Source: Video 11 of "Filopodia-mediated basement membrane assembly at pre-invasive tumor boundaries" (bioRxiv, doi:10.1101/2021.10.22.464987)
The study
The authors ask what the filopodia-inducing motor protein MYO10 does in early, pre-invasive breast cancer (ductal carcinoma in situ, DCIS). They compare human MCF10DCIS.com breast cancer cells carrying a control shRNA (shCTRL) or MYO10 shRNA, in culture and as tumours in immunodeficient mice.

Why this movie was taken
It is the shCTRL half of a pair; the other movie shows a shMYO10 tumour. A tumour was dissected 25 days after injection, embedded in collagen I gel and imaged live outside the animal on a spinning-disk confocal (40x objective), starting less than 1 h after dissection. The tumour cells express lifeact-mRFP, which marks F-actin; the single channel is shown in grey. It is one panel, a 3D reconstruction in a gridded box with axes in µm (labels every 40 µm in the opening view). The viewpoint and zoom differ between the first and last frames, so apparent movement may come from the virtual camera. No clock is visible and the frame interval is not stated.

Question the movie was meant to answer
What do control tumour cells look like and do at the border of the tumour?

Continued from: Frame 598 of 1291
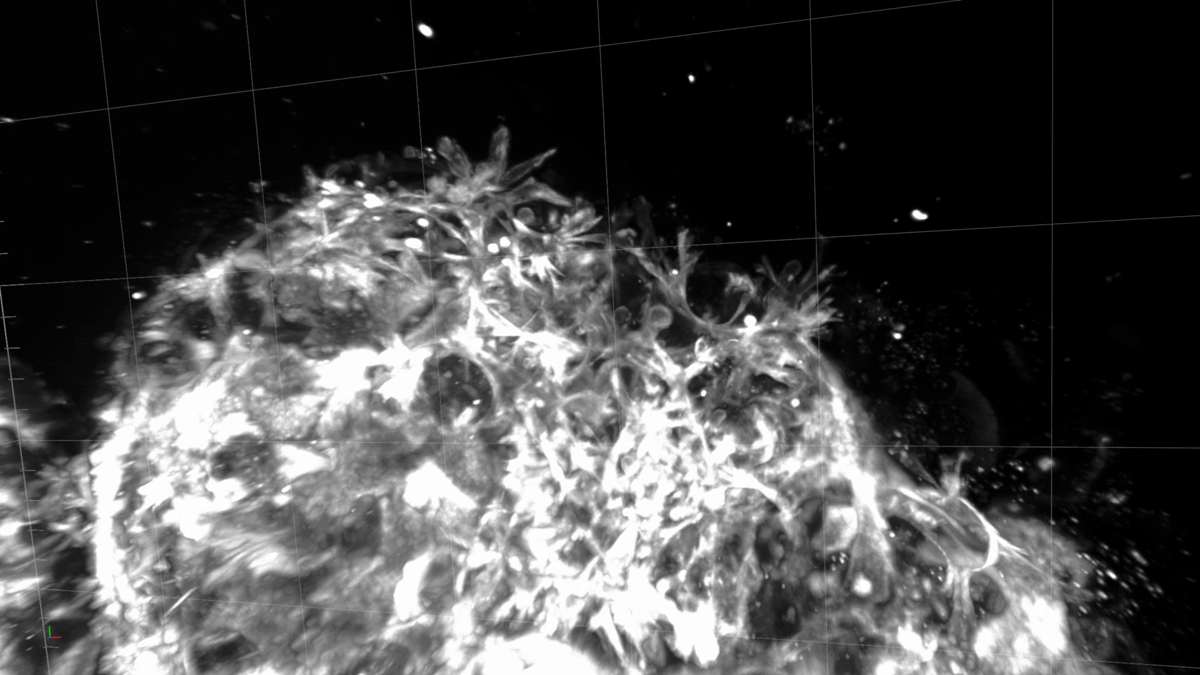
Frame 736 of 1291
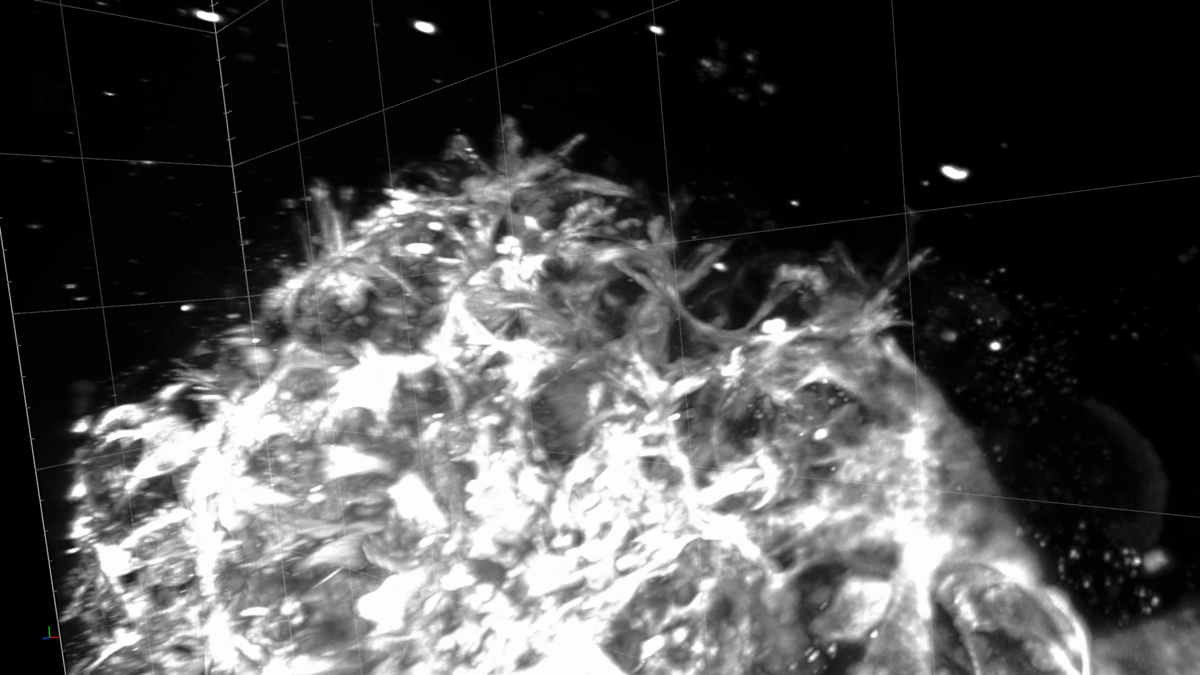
The tumour cells did not visibly remodel: crown spikes, shoulder tuft and flank bundles turn together as the virtual camera swings around the mass, so this is probably still one time point.

The turn shows that protrusive cells lie around the dome rather than in one plane, because a separate group of upright spikes comes into profile beside the crown. Between crown and shoulder, the border forms a smooth concave arc, rich in actin, slung between the bases of two spike groups. Such arcs form in other cells when contractile actin pulls an edge inward between adhesions, so these spikes may sit near anchoring points, though adhesions are not imaged.

The gap to the neighbouring cluster shows clearly at some angles and is covered at others, which weakens the earlier suggestion that its strands reach the flank. Specks now look drawn out, a sign of depth blur, so some of the spikes' blade-like width may also be optical.

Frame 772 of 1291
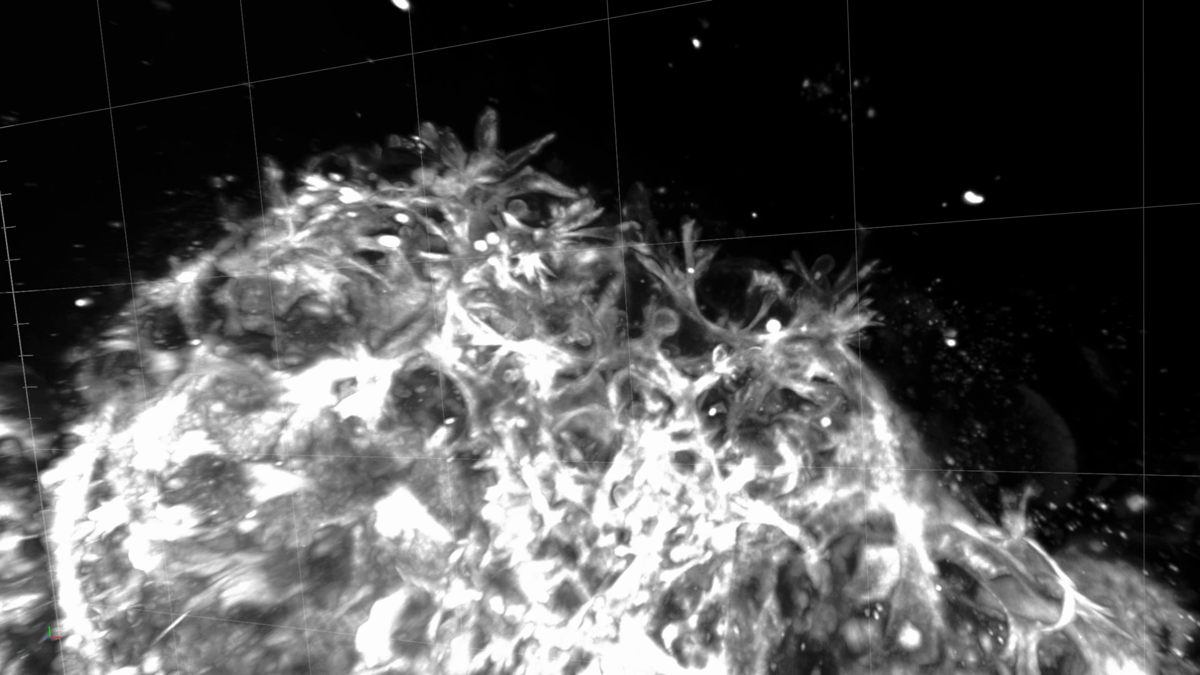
The tumour cells did not visibly remodel: the view is held almost still at first with the border unchanged, then crown spikes, shoulder tuft and arm turn together, so this is probably still one time point.

The less blurred view restores weight to the idea that some crown protrusions are truly broad. Several stay leaf-shaped, some with brighter margins than centres, as expected of a narrow membrane fold or several bundled filopodia rather than one filopodium. At the crown-side end of the concave arc, several spikes fan from a shared base. This fits border cells concentrating protrusions where a tensed edge is probably anchored, though neither force nor adhesion is measured.

Thin-rimmed round bodies are clearer among the spikes, still consistent with blebs or curled protrusions. As the neighbouring cluster swings aside, a dark gap opens along part of the flank, further weakening the case for direct contact there, while the main cluster's thick actin band remains continuous.

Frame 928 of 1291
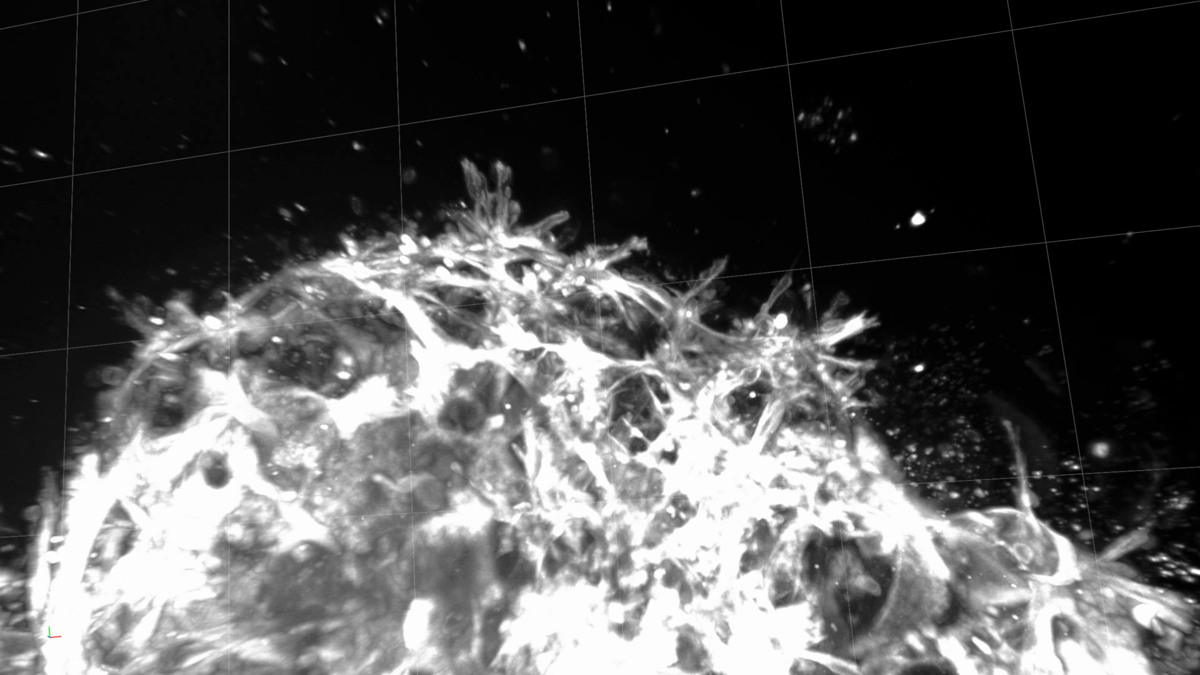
The border cells are remodelling again. For the first two-thirds of the interval only the viewpoint swings and returns. With the box then almost still, structures change in steps, so time has restarted. At the crown end of the concave arc, a pair of upright spikes stands about 20 µm tall, then thins to a fine, bright-tipped thread and is lost within a few steps. The crown's broad blades become a rounder fan, then a narrow tuft of upright fingers. On the arm, a short forked tuft shrinks to a stub and then extends as one spike about 14 µm long, with a second, slanting one nearby. This fits extension by assembly at the tip, but at more than 1 µm across the arm's spike looks too wide for a single filopodium, even allowing for blur, and probably holds several bundles.

The concave arc between crown and shoulder persists but flattens, and bundles and protrusions crowd around it, so that edge is not a fixed cable. Toward the neighbouring cluster, short spikes emerge around a bright actin node that itself persists, perhaps a stable anchoring point or cell junction.

The general brightening, including denser specks beside the arm, does not establish more F-actin or shedding. The dome holds together, and no cell clearly leaves.

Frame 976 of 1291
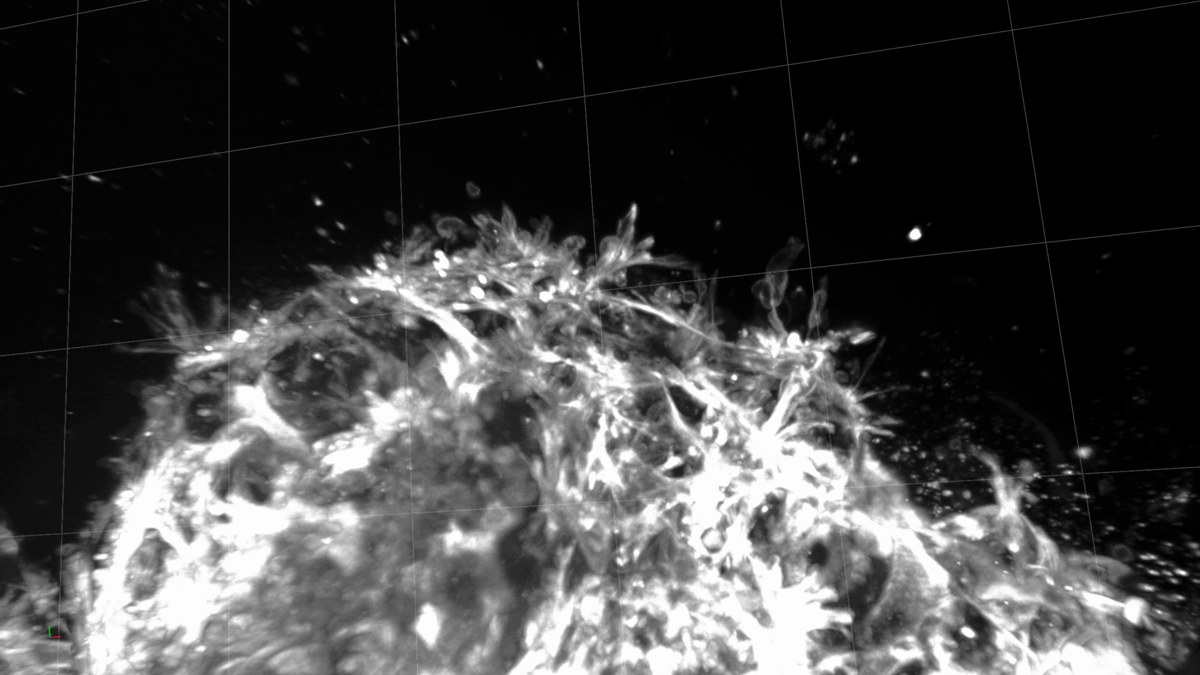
The border cells keep swapping protrusions between sites while the mass stays together. The crown's upright fingers collapse early into a low fringe of short spikes and loops, and a neighbouring fan on the shoulder side then grows taller. On the flank toward the neighbouring cluster, short stubs lengthen step by step into a splayed fan from the persistent bright actin node, suggesting that this node is a lasting site of filopodium assembly. The arm's long spike persists briefly, then shortens into a bent, forked tuft, as expected when growth or adhesion no longer sustains it.

At the shoulder, a pair of thin-rimmed round bodies gives way to a hollow tube, then to a two-lobed body on a narrow stalk, reaching about 14 µm beyond the border. It ends the interval dimmer and more pointed, but still out and still stalked. This strengthens the bleb reading of the rounded bodies, probably pressure-driven, though its lasting several steps and its stalk also fit a curling membrane fold or a vesicle being drawn out.

The flank facing the neighbouring cluster shifts inward more than the dome's interior, hinting at contraction, although drift contributes. The overall dimming is not evidence of actin loss.

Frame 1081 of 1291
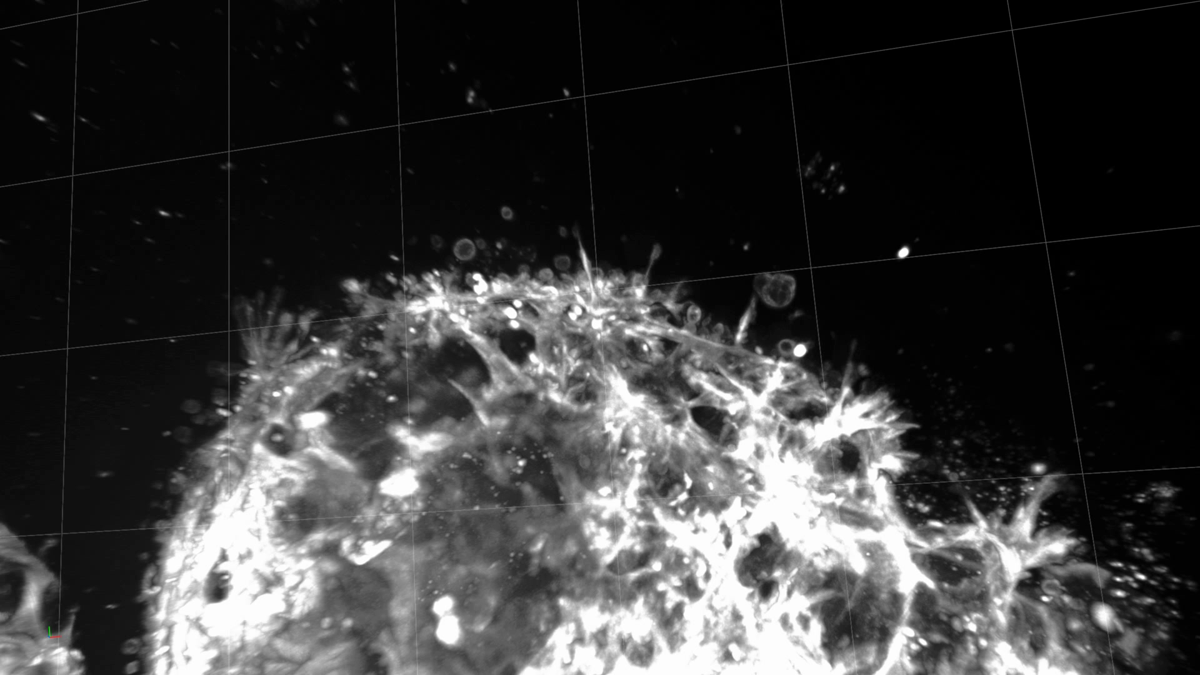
The tumour mass now appears to pull inward while its border keeps turning over protrusions. With the box still, the flank facing the neighbouring cluster steadily retreats and the crown settles, both farther than a nearby loose speck, which strengthens the contraction reading. The neighbouring cluster creeps into view moving the same way, so part of the shift belongs to the whole sample or its gel. Dark, actin-rimmed compartments inside that flank narrow at the same time, as squeezed cells might, though tissue rolling into depth could foreshorten them.

The flank's fan thins to one long, blunt-tipped spike, then refills with a dense set of shorter fingers. The site therefore outlasts its individual filopodia, although its bright node finally dims. The tall fan between crown and shoulder collapses late to a fringe with a few thin spikes, while the arm and shoulder gain splayed, star-like tufts.

Beyond the shoulder, the stalked hollow body draws out to a point, loses its visible stalk and rounds into a thin-rimmed sphere about 5 µm wide that looks separate. Smaller spheres appear off the crown. The large one was therefore probably shed from a bleb-like protrusion, as in other cancer cells that release vesicles of 1-10 µm (PMC4484459); a fine tether could be unresolved.

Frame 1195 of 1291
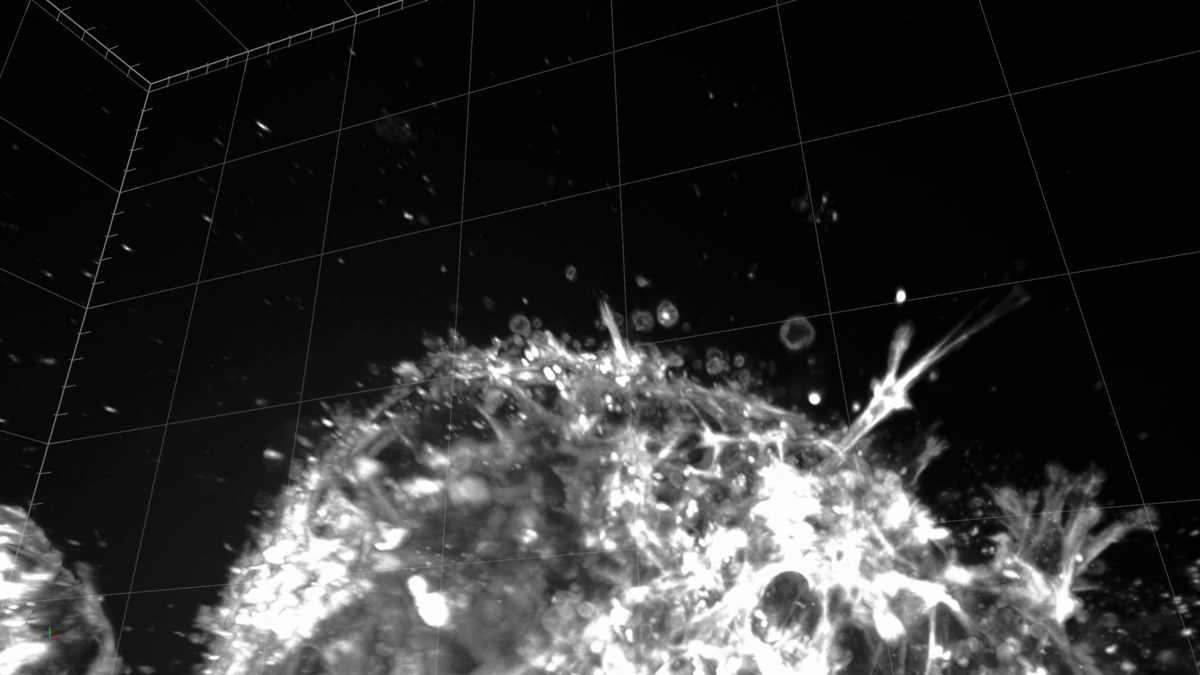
The border cells now send out the largest protrusion so far, at the shoulder toward the arm. A thick process emerges from a star-like tuft within a single recorded step, gaining about 12 µm, then lengthens over later steps with one pause, when its end splays. It becomes a forked process roughly 35 µm long with a bright actin node on a narrow stalk. This is more than one filopodium: probably a cell extension tipped with bundled actin, or a small cell leading out on a tether, a possible early step of invasion. In the last step the node slips back about 7 µm while the tips stay far out and the outer part thins into fine strands, as if the ends grip unseen matrix while the cell pulls or withdraws.

Meanwhile the flank's fan dwindles to one or two spikes and then to a few short stubs, so that site weakens late without clearly vanishing. The arm's tuft opens into a broad spread of fingers.

The large hollow sphere persists after the nearby spike has gone, favouring a shed vesicle. The flank's inward shift slows before the camera turns, so it adds little evidence of contraction.

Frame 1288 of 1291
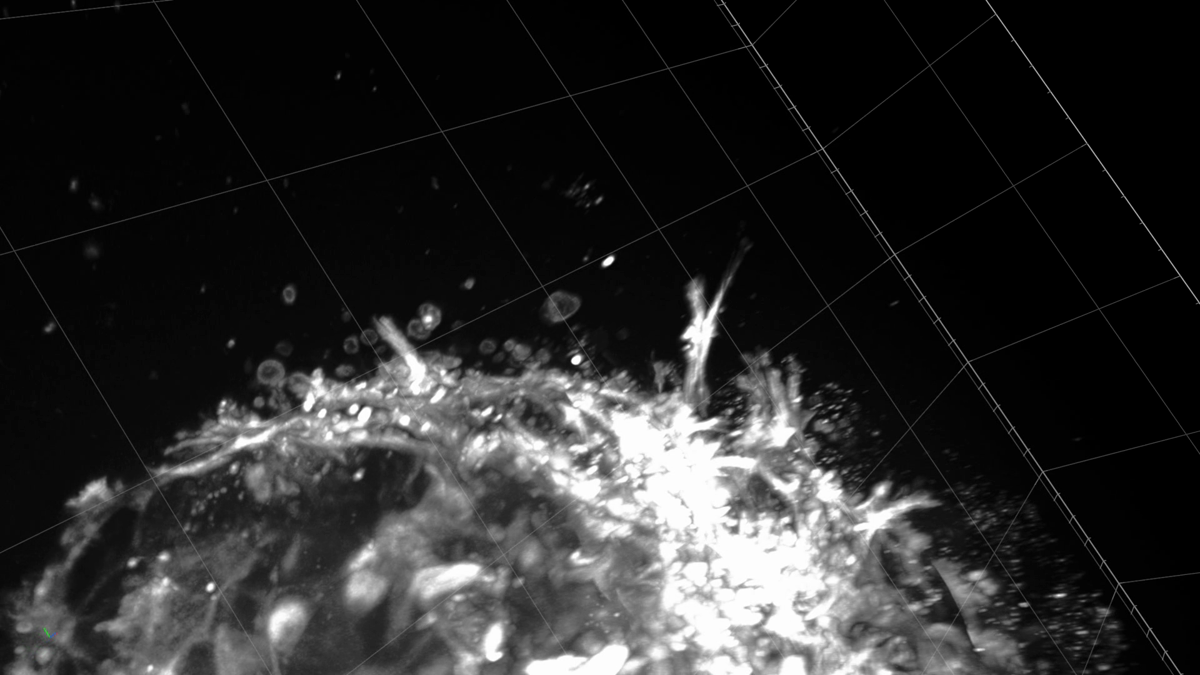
The tumour cells did not visibly remodel: the forked shoulder process, crown spike and arm tuft turn together with the virtual camera, so this is probably one held time point.

The turn strengthens the reading of the forked process as a true outgrowth. It stands clear of the border at every angle, with its actin node still joined to the mass by a stalk, so no cell has left. Its apparent shortening is foreshortening.

The large hollow sphere also stays separate from the border throughout, which favours a shed vesicle, while many smaller rimmed spheres line the crown and may be blebs or vesicles.

Long actin bundles now show arching beneath the crown's short spikes, over a dim interior. They probably belong to flattened, tensed border cells; the dimness could mean unlabelled tissue, a cavity or signal lost with depth.

Overall, these control cells kept a protrusive border while the mass stayed together. MYO10's role needs the knockdown comparison.

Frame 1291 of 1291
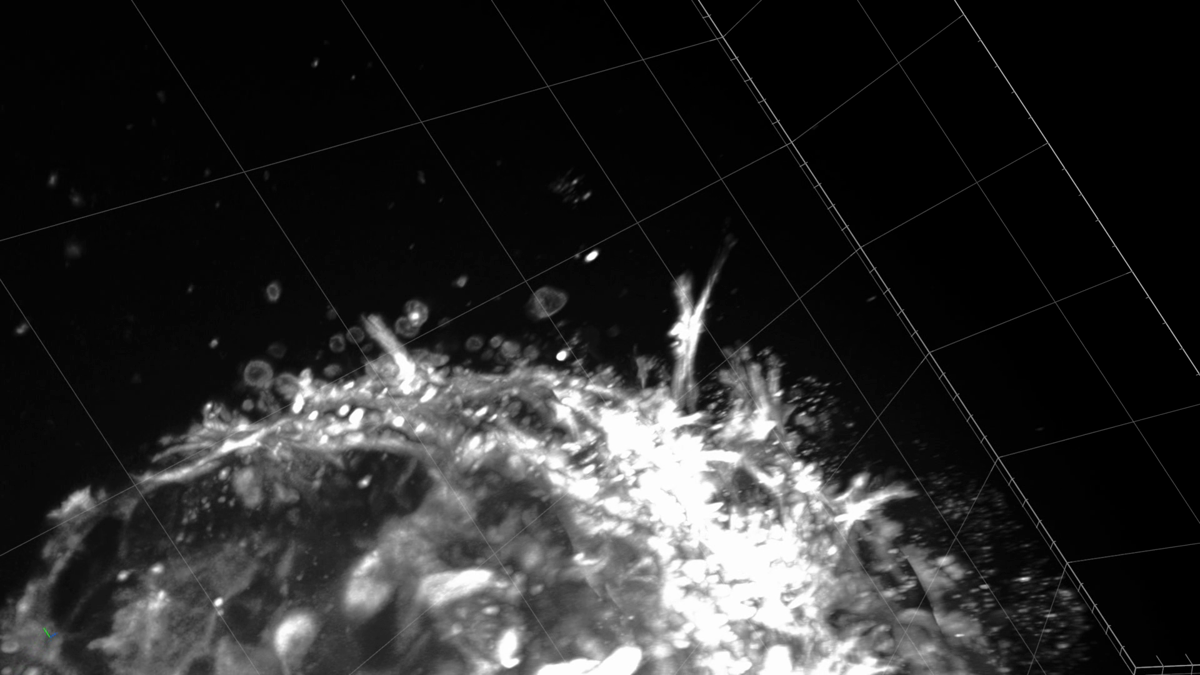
The tumour cells did not visibly remodel in these last few frames. The forked shoulder process, crown spike, arm tuft and rimmed spheres keep their forms and shift together with the box, so this is probably still the same held time point, and their movement is only the virtual camera's.

The forked process ends the movie still joined to the mass. Its stalk carries lengthwise actin strands up to the bright node, where one blunt and one long, thin prong diverge. That structure fits a cell extension built from several actin bundles better than a single filopodium, but whether it would have advanced into the gel or been withdrawn is left open. The border therefore ends protrusive but cohesive, with no cell clearly seen escaping. Because MYO10 and the matrix are not imaged, this movie alone cannot say which protrusions depend on MYO10 or what they grip.

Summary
The tumour's border cells keep assembling and dismantling actin protrusions while the mass stays together, as expected when parallel bundles last only while growth or adhesion sustains them. Times are movie frames, because no clock is shown and long stretches only move the virtual camera. The movie holds just 26 recorded states, shown twice: wide (about frames 214-511) and close (about 874-1171), so events should not be counted twice. Between the passes the states run rapidly backward to the start (about 511-541).

In the wide pass, spikes turn over, and a strand forms across the hollow by about frame 376, incorporating a small free body that is stretched between the two sides. Over the whole series the flank facing the neighbouring cluster and the arm's outer side converge by about 17 and 8 µm; the neighbouring cluster moves the same way as the flank. This suggests contraction of tissue or gel rather than simple drift.

In the close pass, crown and flank fans grow and collapse, and a stalked hollow body becomes a separate sphere. From frame 1096 the shoulder extends a thick, forked process, the same event as the stout spike of frame 445. It reaches roughly 35 µm and remains attached at frame 1291. No cell clearly leaves.

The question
Control tumour cells have a protrusive but cohesive border. They carry many filopodium-like spikes, fans and broader blades (frames 1, 598), which they repeatedly lose and rebuild (frames 880-1168). Those measured close up were about 1-3 µm wide and up to about 20 µm long, so they are probably multi-bundle protrusions rather than single filopodia. Occasionally the cells send out larger extensions (frames 1096-1291).

The movie answers the question clearly for protrusive appearance and turnover, but only partly for behaviour. Lifetimes and speeds cannot be measured, and contraction is hard to separate from gel shrinkage or rolling. No completed invasion is seen, but that does not exclude it over longer times. One dissected tumour may also be affected by cutting. The companion knockdown movie shows a rounder, smoother border with few projecting spikes, but it is one tumour with different display, and MYO10, basement membrane and stroma are not imaged here, so MYO10's role needs replicates.

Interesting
1. Flank filopodium-like spikes repeatedly regrow from one bright actin node (frames 928-1081), which later dims. The node could be an adhesion-supported assembly site or a cell junction. Regrowth is fairly certain; its cause is not. Image tagged MYO10, integrin and E-cadherin with lifeact, and compare knockdown.

2. Thin-rimmed hollow spheres gather outside the crown (frames 976-1291). The largest, about 5 µm wide, can be followed from a stalked protrusion to a separate sphere (frames 955-1081), so shedding is likely, though a fine tether could be missed. They could be large shed vesicles or signs of dying or light-stressed cells. Add a membrane dye and a death marker, lower the light dose, and inhibit ROCK.

3. The forked process keeps its tips far out while its node slips back about 7 µm (by frame 1168), and a strand across the hollow stretches the small body caught in it (frames 319-376). Both could be cells gripping and pulling. The shapes are fairly clear; traction is a guess, and the strand's contact could be overlap in depth. Image labelled collagen, cut the strand by laser to measure recoil, and block β1 integrin.

